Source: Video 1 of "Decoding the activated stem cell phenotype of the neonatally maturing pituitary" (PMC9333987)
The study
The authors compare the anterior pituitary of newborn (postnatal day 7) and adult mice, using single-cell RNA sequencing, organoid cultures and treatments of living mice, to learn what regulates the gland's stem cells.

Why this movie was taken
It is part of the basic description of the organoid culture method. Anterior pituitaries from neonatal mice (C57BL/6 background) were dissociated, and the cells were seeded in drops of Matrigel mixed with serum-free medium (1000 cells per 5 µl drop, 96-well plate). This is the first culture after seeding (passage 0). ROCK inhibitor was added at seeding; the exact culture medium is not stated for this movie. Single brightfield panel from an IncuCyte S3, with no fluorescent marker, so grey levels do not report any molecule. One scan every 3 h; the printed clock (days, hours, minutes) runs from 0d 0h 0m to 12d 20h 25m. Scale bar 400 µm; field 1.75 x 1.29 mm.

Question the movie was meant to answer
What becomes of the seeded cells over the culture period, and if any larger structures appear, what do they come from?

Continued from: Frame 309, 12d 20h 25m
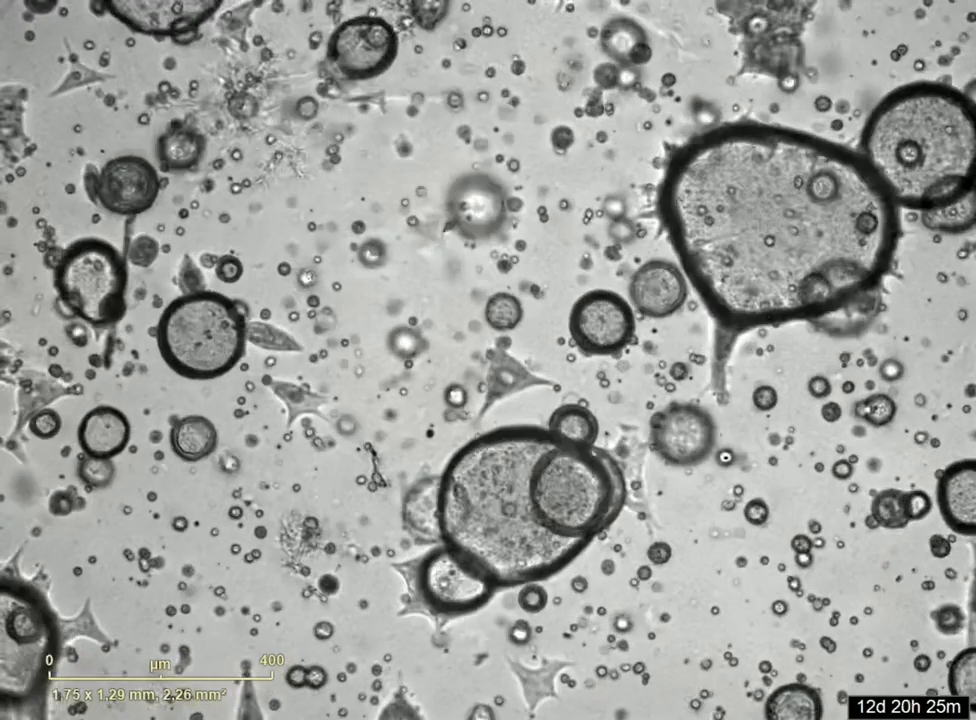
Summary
Dissociated neonatal pituitary cells are mostly single and round at seeding; only a minority grows in the gel. The first growers engage the matrix by 1d 18h. A ~40 µm body, most likely an undissociated cluster, becomes angular around a cavity, while other bodies become spindles, polygons or swollen spheres; two spindles round up at 1d 6h as if dividing, and one polygon forms from two neighbours. Between 2d 6h and 3d 9h several spheres and polygons hollow, probably as epithelial cells secrete fluid into sealed lumens. Inflation then outpaces any visible wall thickening. Two polygonal neighbours join around 3d 15h and share one cavity by 6d 8h; a separate round cyst overlaps their far end and keeps growing on its own. The largest organoid's side lumen empties from 7d 14h, probably into the main one. The organoid inflates steadily until about 9d 23h, then slows, reaching about 480 µm by 11d 5h; its wall keeps rebuilding spikes and keeps one anchored process. From about 11d 8h to 12d 20h it shrinks by about 5% in mean diameter, while the joined pair holds its size and smaller cysts fill until about 12d 8h. Most seeded bodies never visibly grow.

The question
The movie answers this partly. Most seeded cells stay small and round, and whether they are quiescent, endocrine or dead cannot be told. A minority become hollow, cyst-like organoids. Most of those that can be followed enlarge in place from isolated, cell-sized or slightly larger bodies, without cells gathering from the surroundings (0d 0h, 1d 18h, 3d 9h, 6d 23h). Aggregation is therefore not the main route, but it contributes: the largest organoid began as the ~40 µm body visible at 0d 0h, one polygon came from two bodies that met within the first day, and it later fused with its neighbour (3d 15h to 6d 8h). Scans every 3 h in one focal plane cannot prove single-cell origin, and without a marker stem-cell origin is untested here. Stained neonatal organoids in the same study (Video 2) show an E-cadherin-positive epithelium with mostly SOX2-positive nuclei around a lumen, and pituitary organoids are reported to grow clonally from SOX2-positive cells (PMC10442803), which fits.

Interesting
1. Lumens are reversible. The third neighbour's cavity narrows from 6d 23h to about 9d 8h without fully closing, then refills from about 9d 17h while its process eventually shortens. Leakage followed by resealing could explain it. Moderately sure, as focus varies. Test: confocal imaging with membrane and ZO-1 labels, a fluid tracer, and forskolin or CFTR inhibitors.

2. Some structures are angular and spiky, others smooth from the start, and one angular structure later rounds. This could reflect different founder cells, or one epithelium balancing traction against pressure. The shapes are clear; the cause is not. Test: sort and seed single SOX2-reporter cells, image actin live, block β1-integrin or ROCK, and stain for E-cadherin and vimentin.

3. Thin, branching cells appear among the cysts, and one that is slender at 9d 14h looks beaded by 11d 5h and stays so to 12d 20h. They may be mesenchymal, endothelial or glial-like, and could supply signals to the organoids. Identity is a guess. Test: stain for PDGFRβ, CD31 and S100β, then deplete these populations before seeding.

